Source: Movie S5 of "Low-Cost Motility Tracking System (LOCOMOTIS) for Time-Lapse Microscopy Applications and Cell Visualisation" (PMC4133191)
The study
The authors build a time-lapse system from three identical inexpensive USB digital microscopes, inverted under a heated stage and run from one PC, and try it on several cell types and assays.

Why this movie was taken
It is one of three scratch (wound healing) assays recorded in parallel; this one is from camera 1. MDA-MB-231 human breast cancer epithelial cells were grown to near full confluence in a 6-well plate and scratched with the tip of a sterile scalpel. No drug treatment or fluorescent marker is described; this is transmitted light from an overhead LED lamp, at 37°C without CO2 supply. The stack was converted to 8-bit and stabilised against drift. Single panel, no printed clock or scale bar. The caption gives 10 h in total; the methods give one image every 4 min, which does not fit the 240 frames, so the frame interval is uncertain (about 2.5 min if 10 h is right). At the system's maximum magnification a 640-pixel-wide image spans about 0.99 mm; that this applies here is likely but not stated.

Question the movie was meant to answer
Can the system image the cells and the scratch well enough for a scratch assay, and what do the cells do over the recording?

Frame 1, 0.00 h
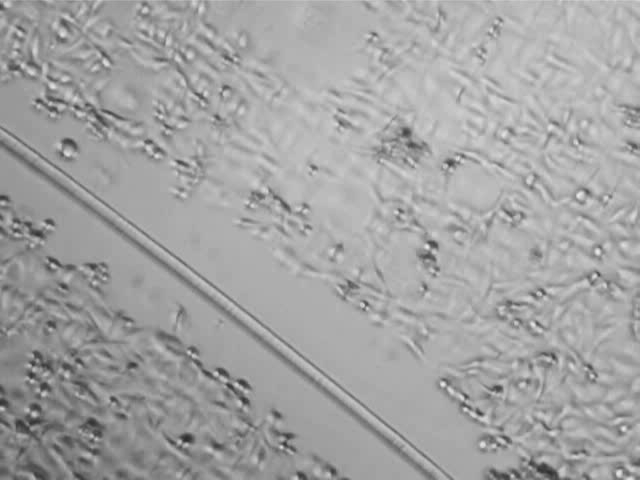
MDA-MB-231 cells come from a triple-negative breast carcinoma and behave more like mesenchymal cells than a cohesive epithelium. From other work, they have little E-cadherin and so tend to migrate individually, pushing out actin-driven protrusions, gripping the substrate through integrins and pulling up the rear with actomyosin. Scratching the layer removes neighbours from one side of the margin cells, freeing them from contact and crowding. The assay asks whether they then move into the space; over hours, division could also help fill it.

Here the wound is fresh and open, roughly 0.2 mm across if the maximum magnification applies. The straight ridge-like line along its middle is probably a groove the scalpel cut in the plastic, which could guide or hinder cells that reach it. Behind both margins most cells are spread, spindle-shaped and attached, with small gaps between them, so the layer is not fully confluent. Refractile round cells cluster along the cut edges, probably loosened or injured by the blade, though some rounded cells deeper in the layer could be in mitosis; one frame cannot separate these. The gap is almost empty, apart from an isolated elongated cell near the lower margin and a round cell or piece of debris beside the groove. No broad advancing front has formed yet.

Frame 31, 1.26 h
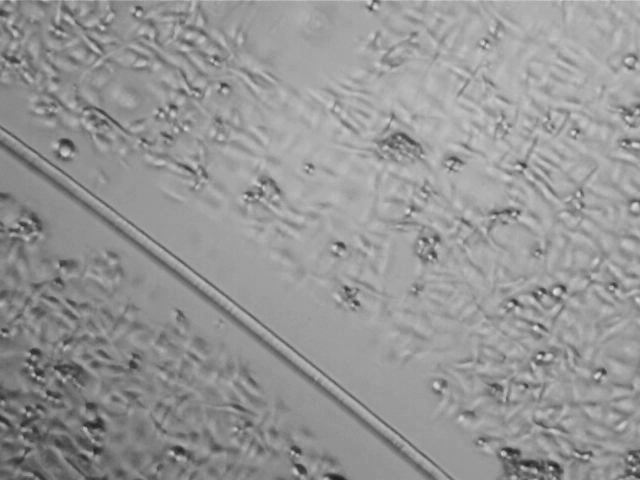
The margin cells are re-spreading, re-establishing grip on the plastic before any substantial migration. Along the lower edge, the row of refractile round cells flattens one after another, mostly between about 0.4 and 1.05 h, leaving low-contrast, spread cells with a fuzzier border. A clump farther along the same edge follows later. The staggered timing, with the groove still sharp, argues against focus drift. Many of these cells were therefore viable and only rounded up by the blade, so the earlier suggestion of injury holds for few of them. Underneath, new integrin adhesions and actin-driven lamellipodia are probably pushing the membrane outward over the bare surface.

Spreading moves the edge by about a cell width at most, and the wound stays open. The isolated cell in the gap shortens instead of advancing, while the round body beside the groove stays put. Behind the upper margin, some loose round cells draw into compact clumps, perhaps poorly attached cells sticking to each other.

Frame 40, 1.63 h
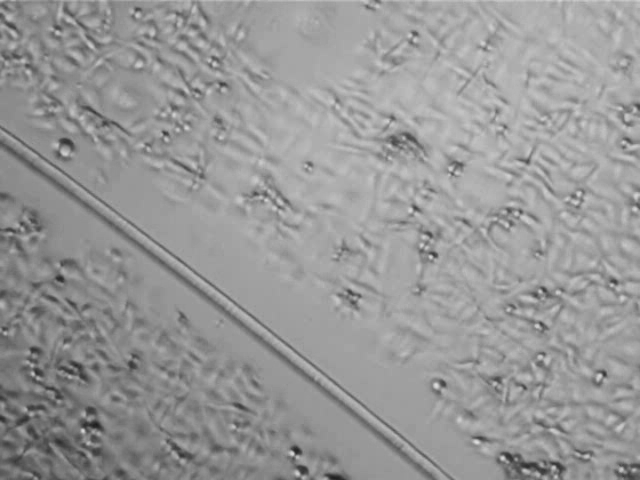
Cells in the layer above the wound are probably dividing. At 1.26 h several smooth, bright, round single cells stand out, one just behind the upper margin and others deeper. At least two deeper ones stay round until about 1.4 h, then abruptly become paired or elongated by about 1.5 h and lose refractility. This fits mitotic exit: a contractile actomyosin ring splits the cell, then the daughters rebuild adhesions and spread. Without visible chromosomes, simple re-spreading remains possible, but the abrupt change supports the earlier suggestion that some rounded cells were mitotic. The marginal cell is a weaker case. It becomes two-lobed by 1.34 h, but by about 1.6 h it is one small, dimmer, star-shaped body with thin arms and not two spreading daughters, so patchy re-attachment or blebbing fits it at least as well as division.

Some clumps are now loosening: one near the upper margin stretches out, and another farther back opens into a beaded chain. Their cells are probably gaining traction on the substrate, so the clumping was partly temporary. The wound hardly narrows, and the round body by the groove remains unchanged, making mitosis there less likely.

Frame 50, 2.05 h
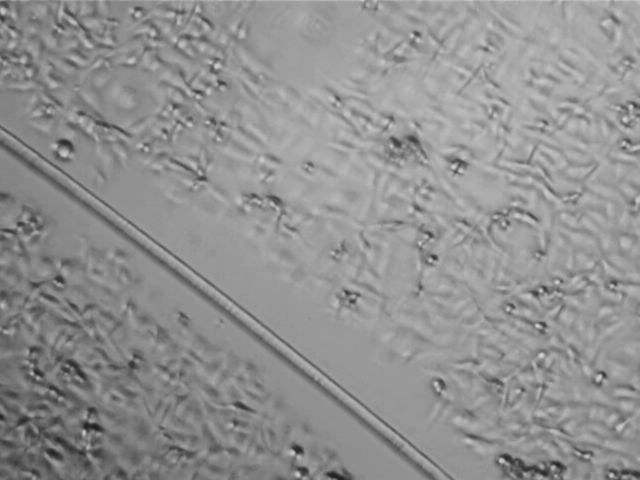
The loose cells above the wound are reshaping one another more than they are travelling, probably through a contest between actomyosin contraction, cell-cell sticking and grip on the plastic. The elongated clump near the upper margin gathers into a short arch with a thin tail, mostly by about 1.84 h, so its earlier stretching was not lasting dispersal. The star-shaped cell nearby draws in its projections. The large clump deeper in the layer resolves into two dark bodies with small beads around them; whether those beads are blebs, fragments or small cells cannot be told here.

Elsewhere adhesion seems to win: a refractile group farther back flattens into an elongated form, and the lower body of the beaded chain separates slightly from those above while a thin strand still runs below it.

Neither margin clearly advances, and the isolated cell in the gap stays near its place. At two hours, protrusion and contraction are active but have not yet become net migration into the wound.

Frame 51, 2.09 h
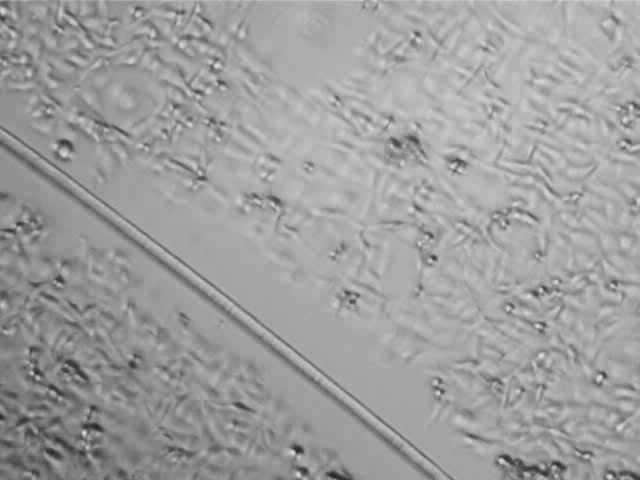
A cell on the upper margin, well along the wound near its far end, is dividing. Still spread at about 1.05 h, it was round by 1.26 h and stayed smooth and refractile to about 2.0 h. At 2.05 h the round body has just begun to elongate, and by 2.09 h, one frame later, it is two smaller round lobes pressed together. Rounding for some 50 minutes followed by a fast split, with both halves still round and bright, fits mitosis ending in anaphase and cytokinesis better than re-spreading, which would flatten the cell. Underneath, the spindle has probably separated the chromosomes while an actomyosin ring, positioned by RhoA activity at the cell's equator, pinches the cortex between them. DNA and furrow are not resolved, so this remains an inference, and two flattening daughters would strengthen it.

The lobes line up roughly with a faint process below the cell. In other cultured cells, retraction fibres left during rounding help orient the spindle; that may apply here.

Elsewhere the layer hardly changes: the lower margin and the isolated cell in the gap hold position, so the wound gains no visible cover over this step.

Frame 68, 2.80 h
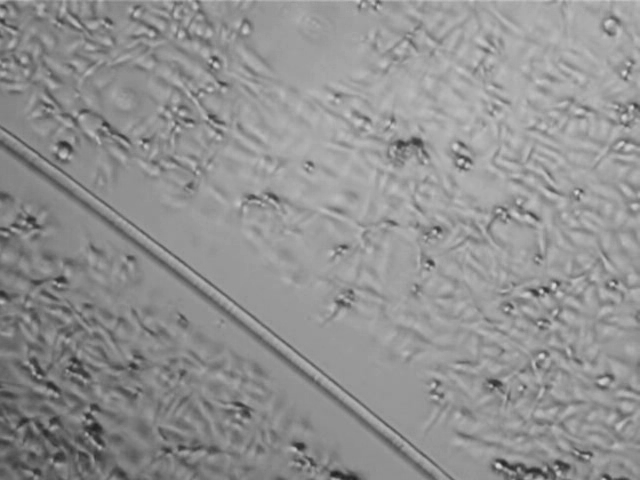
Individual cells are now probing the wound while thin, flat cells at both margins creep slowly into it. The compact clump at the middle of the upper margin sends a narrow process into the gap, clear from about 2.4 h and near full length by 2.6 h. Probably actin assembly extends it while new integrin adhesions hold it. Nearby the balance is reversed: the arched clump loses most of its thin tail, probably by contraction and rear release.

Since about 1.3 h each margin has gained only some micrometres, at roughly 2–5 µm per hour if the maximum magnification applies. At the lower margin this is several times slower than the early re-spreading. The isolated cell in the gap barely moves; the margin is coming to it. The round body near the groove starts to drift toward the groove after about 2.3 h.

Cell rounding continues in the layer. A cell far from the wound becomes smooth and round, possibly entering mitosis, whereas a long-rounded cell deep behind the far end of the upper margin dulls and starts to flatten after about 2.64 h, fitting mitotic exit or simple re-spreading. The two-lobed pair at the margin loses some refractility but remains compact, so it has not yet given the clear daughter spreading that would strengthen the division reading.

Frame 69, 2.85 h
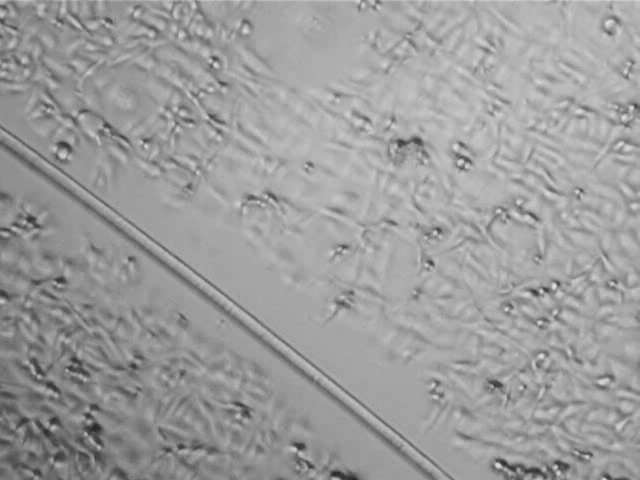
The cells hold their arrangement over this single-frame step, with no new division, detachment or advance into the wound. That does not mean they have stopped. In other work, MDA-MB-231 cells on plastic typically crawl at a fraction of a micrometre to about one micrometre per minute, so in roughly 2.5 minutes most would move a couple of micrometres at most, barely resolvable here. The slight brightening around the upper margin is shared by the empty gap, so it is probably illumination and not cells thinning as they spread.

The clump at the middle of the upper margin keeps its narrow process in the gap at about the same length. Having been clear since about 2.4 h, it is probably held by adhesions and not just a fleeting probe, but its cell body has not followed. The arched clump and the two-lobed pair also keep their shapes, so the division reading for that pair is neither strengthened nor weakened.

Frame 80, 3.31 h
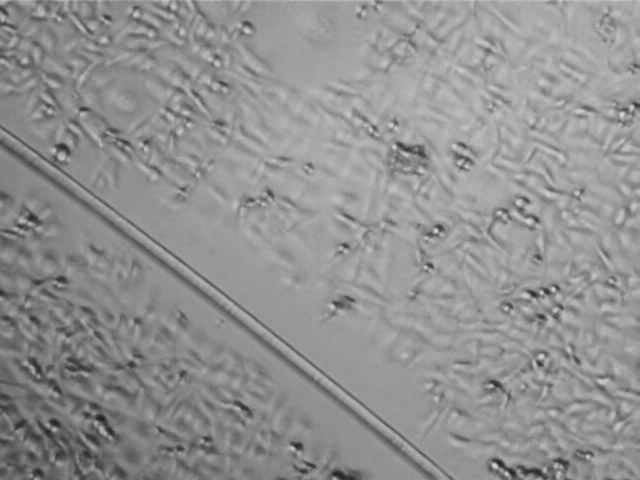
The pair of cells at the far end of the upper margin now gives the evidence it lacked: both lobes flatten and lose refractility by 3.31 h without separating far. This strengthens the division reading, with daughters probably rebuilding integrin adhesions as mitotic cortical tension relaxes.

The round cell deep in the layer, suspected of entering mitosis, takes another course. It shrinks, turns irregular and star-like by about 3.14 h, then becomes a cluster of small beads. That fits apoptotic blebbing, in which ROCK-driven contraction breaks up the cortex, better than a clean two-way split, although blebbing during mitotic exit remains possible.

Elsewhere, the large dark clump first gathers into one band, then opens after about 3.14 h into a granular patch, perhaps partial spreading or disintegration. Part of a nearby arched chain rounds up and brightens by 3.10 h, through mitotic rounding or loss of grip.

At the wound, the middle clump's process shortens without its body following, so adhesion there did not become traction. Flat, low-contrast cells do better: they keep creeping into the bare strip from both sides, by a few micrometres since 2.80 h. The round body near the groove has now moved about 5 µm toward it, with a margin cell pressed close behind, so it may be carried or pushed as well as crawling.

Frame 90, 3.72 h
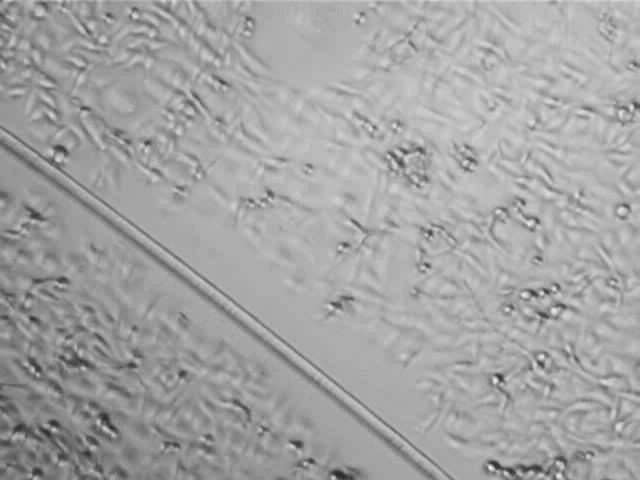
Cells behind the upper margin are still exchanging rounded and spread states, a balance between cortical tension and grip on the plastic. A compact refractile pair in the layer starts stretching at about 3.5 h, then flattens quickly between about 3.64 and 3.72 h, leaving a low-contrast body with a thin process. Tension has probably dropped while new integrin adhesions anchor actin-driven spreading; this fits daughters after mitosis or simple re-attachment.

Farther back, beside the cell-free patch, a round cell becomes two stacked lobes, suggesting cytokinesis, though two overlapping cells are possible. Another cell, far from the wound, becomes smooth and round by about 3.51 h and stays so, perhaps entering mitosis.

The large dark clump continues opening, now a ring of refractile bodies around a paler centre. That could be cells spreading from an aggregate or fragments of dying ones. The wound remains open: the middle clump changes shape in place, and neither margin gains clear ground.

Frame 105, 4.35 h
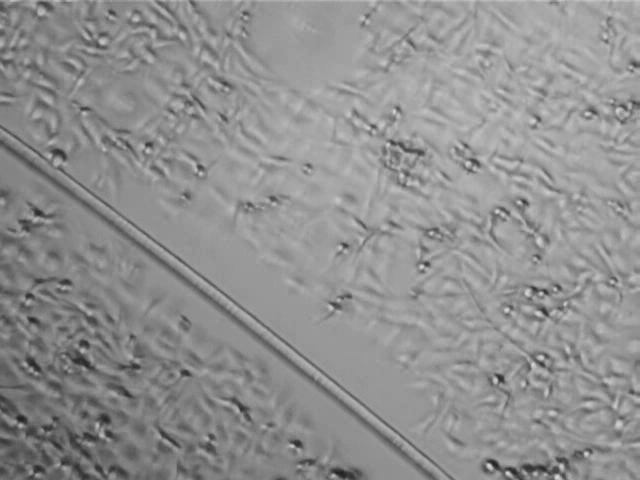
The cell far from the wound that had been smooth and round since about 3.51 h now leaves that state, but not as a clean division. It is still large and round at 4.02 h, shrinks and turns lumpy within about 5 minutes, is drawn out by about 4.27 h and granular and low-contrast by 4.35 h. Two daughters never appear. Rapid shrinkage followed by a granular outline fits blebbing, perhaps death, better than cytokinesis, though a disorderly mitotic exit is possible. Another cell deep in the layer rounds up by 4.35 h, perhaps entering division.

In the arched chain, a compact cell stretches into a thin strand after about 4.02 h, probably as grip on the plastic outweighs contraction. In the cluster below it, a round body breaks into small beads by 3.93 h, and a beaded, wavy strand leads away from it by 4.14 h. Blebbing is likely, but whether this cell is dying or re-spreading is unclear.

The wound stays open, but slow creep of flat margin cells continues on both sides, and the isolated cell below the groove now has margin cells around its base. The round body, followed by a small margin cell, reaches the groove's edge by about 4.35 h, having moved roughly 13 µm toward it since about 2 h. Its sustained, directed drift makes it less likely to be inert debris, though pushing by neighbours could move it too.

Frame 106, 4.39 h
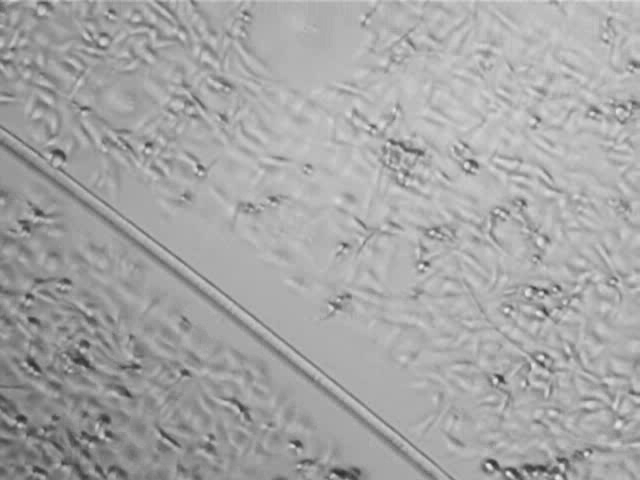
The cells essentially keep their arrangement over this single-frame step, as expected when shape change and crawling take many minutes. The overall brightening includes the empty wound, so it is illumination and does not show cells thinning as they spread.

The clearest local change is in a refractile cell just beyond the large dark clump, away from the wound. Its outline goes from slightly lumpy to smoother and more compact, which would fit rising cortical actomyosin tension as a cell rounds for mitosis. One frame is not enough to exclude simple loss of grip, and no furrow is visible. Farther back, a small rounded cell becomes a little more compact and shifts by less than its own width, probably by contracting toward one side.

The arched chain keeps its curved process, so its adhesions are probably still holding against contraction. Neither margin gains ground, and the wound stays open.

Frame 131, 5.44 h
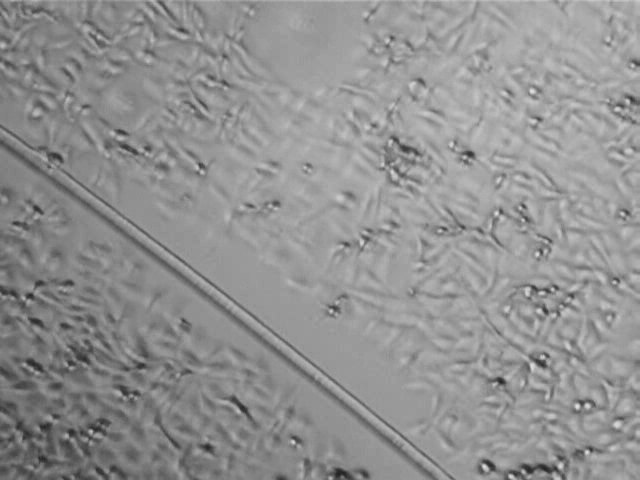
A cell in the layer beyond the far end of the upper margin gives one of the clearer divisions so far. It stands out as a large, smooth, round body by 4.94 h, becomes two adjoining round lobes by 5.10 h, and is still paired at 5.44 h. This fits mitotic rounding followed by cytokinesis, with an actomyosin ring probably separating the daughters, which have not yet spread.

The refractile cell just beyond the large dark clump does not follow that course. It turns lumpy, dark and irregular by 5.27 h without a clean split, weakening the mitosis reading at 4.39 h; blebbing or contraction is likelier. The cell that shrank and turned granular by 4.35 h draws back into one small, dark, compact body by about 4.9–5.2 h, which again speaks against a division there.

Nearby, a granular body stretches and meets the arched chain's process by about 4.94 h, perhaps through cell-cell contact or mere overlap.

At the upper margin, the middle clump and a branched cell behind it contract into compact bodies, yet the wound is narrowing. Thin, flat cells have moved into it from both sides at roughly 3–7 µm per hour since 4.35 h, if the maximum magnification applies, probably by lamellipodia too faint to resolve. The round body settles onto the groove's edge.

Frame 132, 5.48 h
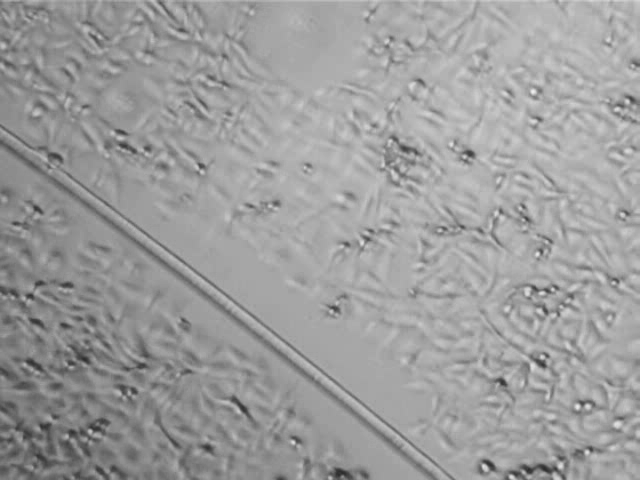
The cells hold their arrangement over this single-frame step, with no clear new division, detachment or advance into the wound. The lower layer looks paler, but so does the empty gap, so this is illumination and not cells thinning as they spread. At most, a small refractile cluster in the lower layer draws slightly closer together, perhaps by actomyosin contraction, though the change is too small to rely on.

The two round lobes beyond the far end of the upper margin remain paired and bright. If they are daughters, their cortical tension probably has not yet dropped enough for spreading, so the division reading stands but is not strengthened.

In the lower layer, elongated cells keep their shared alignment and fan out from a common point, probably through mutual contact guidance and adhesions that outlast a few minutes. This local order has not become directed movement, and both margins stay in place.

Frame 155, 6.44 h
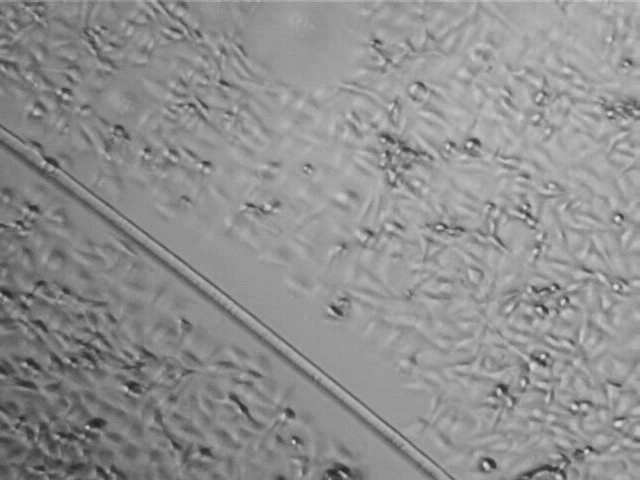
The lower margin has now reached the groove over much of its length. Flat cells fill most of the strip that was bare below it, the once isolated cell there is surrounded, and by 6.44 h a spindle-shaped cell lies along the groove's lower edge. The upper margin keeps advancing too, though a wide bare strip remains in front of it. Probably each thin cell advances by actin protrusion and integrin grip until it meets the step in the plastic; no cell clearly crosses it.

The body beside the groove also looks alive. Having drifted there over the previous hours, it flattens against the edge from about 5.9 h and is a low dome on it by 6.44 h, with a smaller body just behind it. MDA-MB-231 cells follow contact guidance in narrow channels (PMC5997297), and the groove edge may act similarly.

In the layer, the refractile cell just beyond the large dark clump rounds up after all: still dark and uneven at 5.65 h, it is smooth and larger by about 5.9 h, which reopens the mitosis reading the 5.44 h note weakened. Swelling of a dying cell could look similar, and no furrow is visible. The paired lobes beyond the far end of the upper margin lose contrast after about 6.28 h, probably daughters starting to spread. Above the arched chain, a flat cell contracts into a small round body by 5.82 h, then moves to the chain's upper tip by about 6.28 h, perhaps pulled along an attached process.

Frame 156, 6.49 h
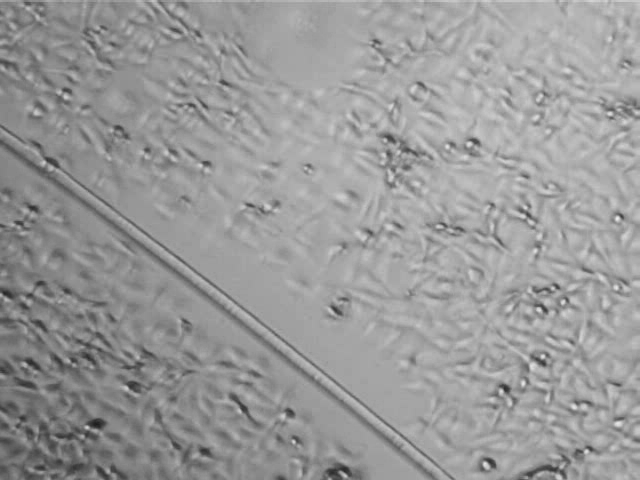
The cells keep their arrangement over this single-frame step, with no new division, detachment or advance into the wound. The layer brightens slightly along with the empty gap, so this is illumination and not cells thinning as they spread.

The refractile cell just beyond the large dark clump stays smooth and round, now for over half an hour. That duration is compatible with mitosis, but without a furrow, swelling before death is still possible. The body beside the groove keeps its flattened shape, so that change was not a one-frame flicker, though this adds little evidence that it is alive.

Deeper behind the upper margin, a refractile cell keeps a long, straight process running toward the wound. It is probably anchored by adhesions and held under tension, but the cell body has not followed.

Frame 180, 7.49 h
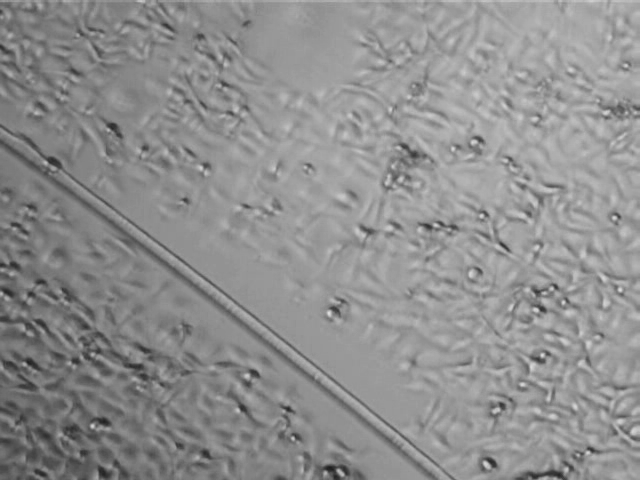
One cell in the layer past the large dark clump completes the clearest division sequence in some time. It is elongated at 6.49 h, rounds from about 6.65 h, stays smooth and round until 7.15 h, then becomes two adjoining lobes by 7.32 h. Cortical actomyosin probably stiffened it for spindle assembly before a contractile ring cleaved it. A flat, pale cell closer to the wound becomes compact and refractile, perhaps entering mitosis, with no furrow yet.

Another large, pale, round cell behind the dark clump takes a different course. It starts to distort at 7.15 h, becomes star-shaped by 7.32 h and granular by 7.49 h, which fits collapse with blebbing, probably death, better than cleavage. The refractile cell just beyond the clump is still round after about 1.6 h, making ordinary mitosis less likely; arrest, injury or poor attachment are possible.

In the arched chain, one body contracts while a thin process still tethers it. Neither margin clearly advances, so the wound stays open.

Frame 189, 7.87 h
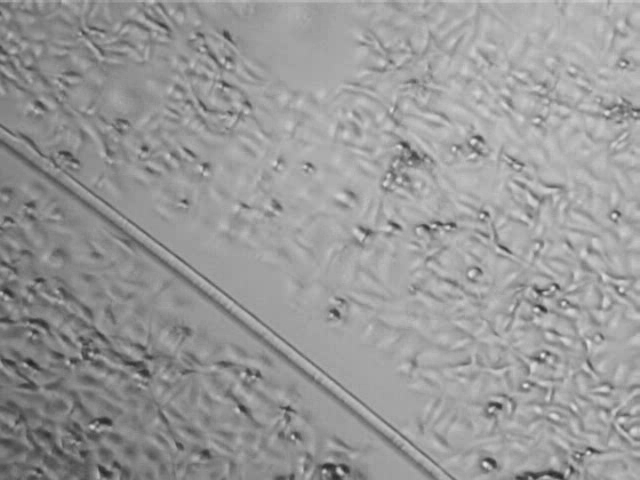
The body beside the groove, continuous with the one followed since the start, now acts like a living, motile cell, much strengthening the 6.44 h suggestion. It stays compact on the groove until about 7.53 h, breaks into an irregular outline by 7.62 h and reaches off the groove by 7.70–7.74 h. By 7.87 h it is a broader, ring-like body on the upper side. Actin protrusions have probably found grip on the flat plastic, with contraction drawing the cell body after them. Because it leaves the groove sideways, toward the upper margin, guidance along the groove looks less important.

On that margin nearby, a dark, compact cell keeps its shape until about 7.74 h, then opens within a few frames into a hollow, irregular outline. That could be protrusion with partial re-attachment or blebbing; the frames do not decide. Just beyond the large dark clump, the long-rounded cell turns lumpy instead of splitting into two clear lobes, which favours blebbing or failed spreading over ordinary mitosis. The middle clump loses refractility in place, and the wound remains open.

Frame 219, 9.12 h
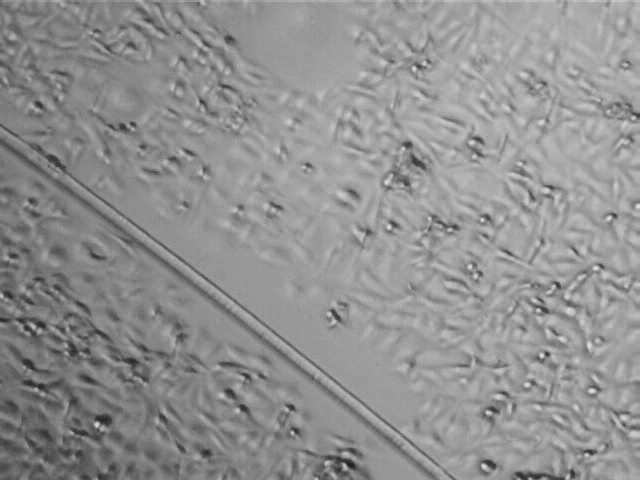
A round cell in the layer between the large dark clump and the far end of the wound divides. It is the pale cell that became compact before 7.49 h; already round by about 6.8 h, it stays smooth until 8.91 h, then shows two adjoining lobes by 9.04–9.12 h. The quick split fits cytokinesis, with a contractile ring probably separating daughters that have yet to spread. Rounding for at least two hours is long for a mitosis, so the spindle checkpoint may have delayed anaphase, or the cell may have been poorly attached before it entered mitosis.

The body beside the groove reverses its sideways excursion: by about 8.28 h it is back against the groove, and it then stays narrow and elongated along it. This corrects the 7.87 h view that the groove mattered less; its edge probably offers favoured adhesion or contact guidance.

At the upper margin, the middle clump spreads into a broad, branched form by 8.28–8.49 h, then contracts again by 8.91 h. Protrusions probably formed, but their grip did not outlast actomyosin pull. Deeper in the layer, a compact row of cells sends out projections, and another body that appears refractile at 8.08 h stretches into a long strand. The wound remains open, and the advance of both margins has nearly stalled since about 6.5 h: the lower cells are at the groove, while the upper ones still face bare plastic.

